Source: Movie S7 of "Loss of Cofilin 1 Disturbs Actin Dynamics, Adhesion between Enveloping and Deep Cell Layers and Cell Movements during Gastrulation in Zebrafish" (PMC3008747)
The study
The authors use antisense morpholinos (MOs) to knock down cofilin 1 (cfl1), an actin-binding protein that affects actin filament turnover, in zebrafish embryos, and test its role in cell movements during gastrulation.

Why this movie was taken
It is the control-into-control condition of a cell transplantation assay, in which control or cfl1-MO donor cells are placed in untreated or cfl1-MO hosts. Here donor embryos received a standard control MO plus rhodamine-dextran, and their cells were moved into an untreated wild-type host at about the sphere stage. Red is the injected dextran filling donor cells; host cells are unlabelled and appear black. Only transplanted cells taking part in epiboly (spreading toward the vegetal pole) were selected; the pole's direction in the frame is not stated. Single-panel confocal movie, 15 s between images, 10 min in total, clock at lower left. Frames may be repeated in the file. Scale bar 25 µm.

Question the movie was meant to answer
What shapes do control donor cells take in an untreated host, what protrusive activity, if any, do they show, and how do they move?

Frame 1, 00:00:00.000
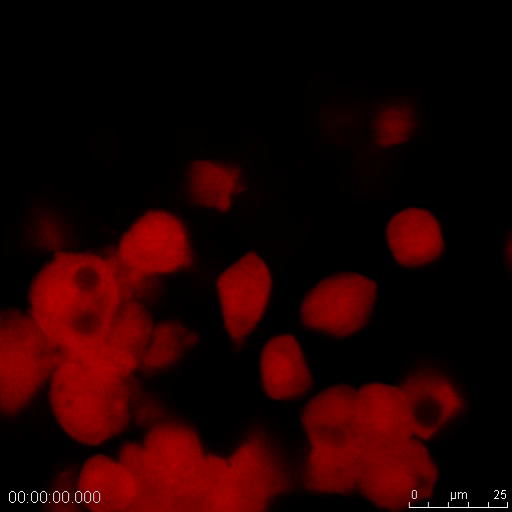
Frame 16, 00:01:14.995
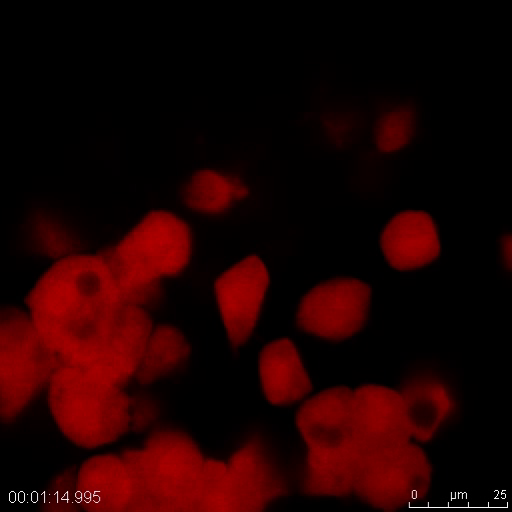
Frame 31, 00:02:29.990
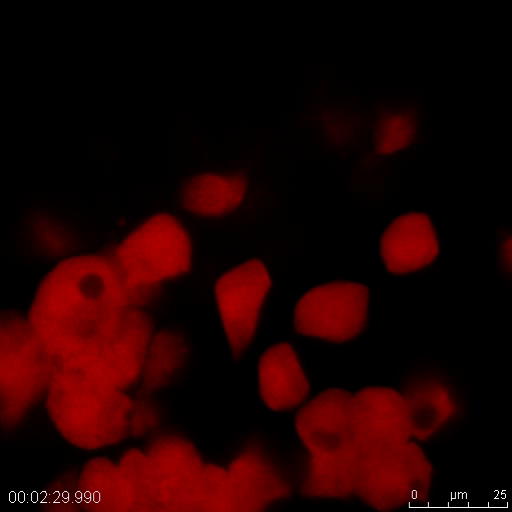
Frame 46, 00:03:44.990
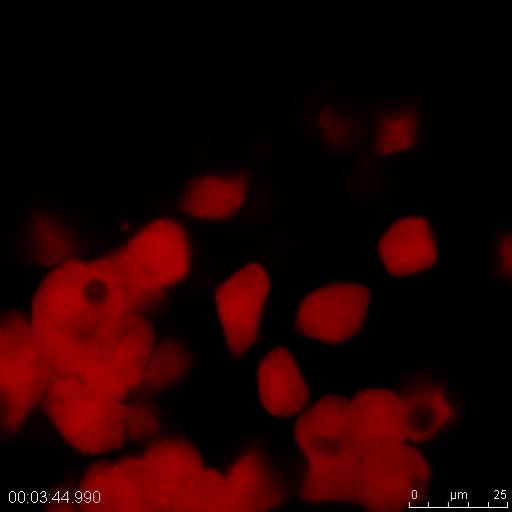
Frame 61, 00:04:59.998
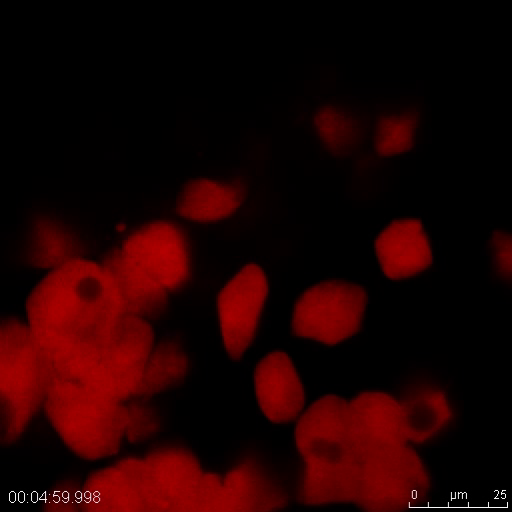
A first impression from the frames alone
The shared drift hides a strain pattern: stretch along the drift axis with slight convergence across it. Seen: read by eye, the donor pair farthest upstream moves about 3 µm along the drift, the ragged donor, left cluster and most isolated donors about 5-6 µm, the egg-shaped donor about 9 µm, and the near edge of the lower group appears to recede by about 11 µm. The gap between the left cluster and the lower group therefore widens. Across the drift, the oval donor and the one farthest from the left cluster move about 4 µm toward the left cluster, which hardly moves sideways. Known: convergence and extension and vegetal spreading shape zebrafish deep cells in gastrulation. Inference: the tissue may be stretching along one axis while narrowing along the other, which would make these cells recorders of tissue strain. The right-hand cluster moves only about 4 µm and breaks a simple gradient.

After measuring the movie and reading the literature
Transplanted fish cells drift unevenly; tissue stretch unproven
In one embryo, control cells transplanted into a fish embryo drift the same way over ten minutes while most on the right also slide left, so the marked cells move slightly closer side to side, but the lengthwise spreading depends on three cells or edges and one optical slice cannot show that the tissue itself is stretching.

The decisive tests cannot be run: host cells are unlabelled, there is no z-stack, and no second control-into-control embryo was filmed. The strain reading is therefore undecidable here.

During gastrulation deep cells spread vegetally and gather dorsally. The first reader proposed that control donors in this movie record that deformation, stretching along the drift and narrowing across it. I tracked 12 landmarks in this one embryo.

The uneven motion is seen. All 12 drift down the frame, from about 3 µm for the farthest upstream cell to about 8 µm for the egg and the lower lobe; 4 of 5 right-side landmarks also slide 3-5 µm left, while the left cluster hardly moves sideways. The tracker returns almost no strain from synthetic drift and the right value from a planted 4% strain.

Approach across the drift, about 4-5%, keeps its sign in all 9 single, 36 double and 84 triple omissions. Spreading along the drift keeps its sign in 83 of 84 triple omissions, but shrinks to zero without the upstream cell, the egg and the lower edge, and loses significance without the upstream cell and lower edge. The lower edge is the weakest landmark: its halo sharpens as it recedes. The gap to the left cluster widens in 3 of 7 columns and narrows in 3. A neighbour of the upstream donor brightens about fivefold, so tissue probably moves through the section.

Several measurements oppose a strain reading. The six isolated cells alone give p=0.07 against rigid motion. With clusters counted once, the affine model predicts a left-out cell barely better, or worse, than plain drift. Cell shapes change inconsistently. In S9, control donors in a cfl1-morphant host show no convergence (+1.6%), where 4.5% would have been found; S9 is too weak to test stretch. S8 and S10 could not be tracked. For the strain reading, rotation explains almost nothing and a rotating sphere fits worse, so the reader's rigid-motion refutation is not met.

The paper uses this movie for cell shape and pseudopods (Figure 11A) and measures convergence and extension over hours without transplants (Figure 8). It reports no strain here. Whole-embryo maps already show medio-lateral compaction with antero-posterior expansion at 8-10 hpf.

Verdict: uneven drift and slight sideways approach confirmed in one embryo; lengthwise spreading fragile; cause untested. As biology it would be ordinary convergence and extension. A z-stack with labelled host nuclei would decide it.

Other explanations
1) Drift plus in-plane rotation: F-test p 0.002 against with 12 points, but these are not independent; isolated cells p 0.073. Not excluded.
2) Rigid rotation of a sphere (350 µm radius assumed): worse BIC than affine in all four sets, fits pressed to the position limit. Disfavoured.
3) Curved tissue sliding through the section: pairL brightens, lower halo sharpens; the large left cell's nucleus looks fainter late (by eye). Plausible contributor to pairR and lower edge. Does not easily explain round and oval, whose left and right edges both move ~4-5 µm left.
4) Independent migration: affine residual 1.56 µm rms, oval and egg off by 2 µm or more; S9 has 2.3 µm scatter with no significant pattern. Strong.
5) Stage drift: common to all cells, cannot make differences.
6) Tissue strain: right signs and near-zero divergence, but not separable from 3 and 4.

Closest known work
Nearest: PMC8481280 (opened): whole-embryo light-sheet strain maps; dorsal medio-lateral compaction with antero-posterior expansion at 8-10 hpf. Same signs; differs in using all nuclei in 3D, 110 µm domains and 30 min. Left as new here: only that sparse donors in one plane might show it over 10 min, which is unproven.
PMC6917746 (opened): pan-embryo tracks split into epiboly and convergence components; no donors.
PMC3744077 (opened): deep-cell 3D tracks, sphere to 50% epiboly, individual intercalation; supports the independent-motion rival, earlier stage.
PMC3008747 (source, opened): convergence and extension in Fig 8.
PMC3073981 (search abstract only): ptenb morphant gastrulation.

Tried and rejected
Threshold centroids: egg and ragged merge with neighbours at low thresholds; cross-check only. First fit script crashed after one line, rerun. Second lower-edge point at (105,465) locked onto the masked clock border. Nucleus minimum searches hit their window edges, so not used. S8 and S10 strain values discarded. Cell shape inconclusive. Halves of the movie: across -2.5 and -1.8%; along +1.1% (interval spans 0) and +2.9%. Withdrawn from my first draft: that the gap 'does not widen' anywhere with crisp edges (mixed), and that S9 speaks against stretch (underpowered).

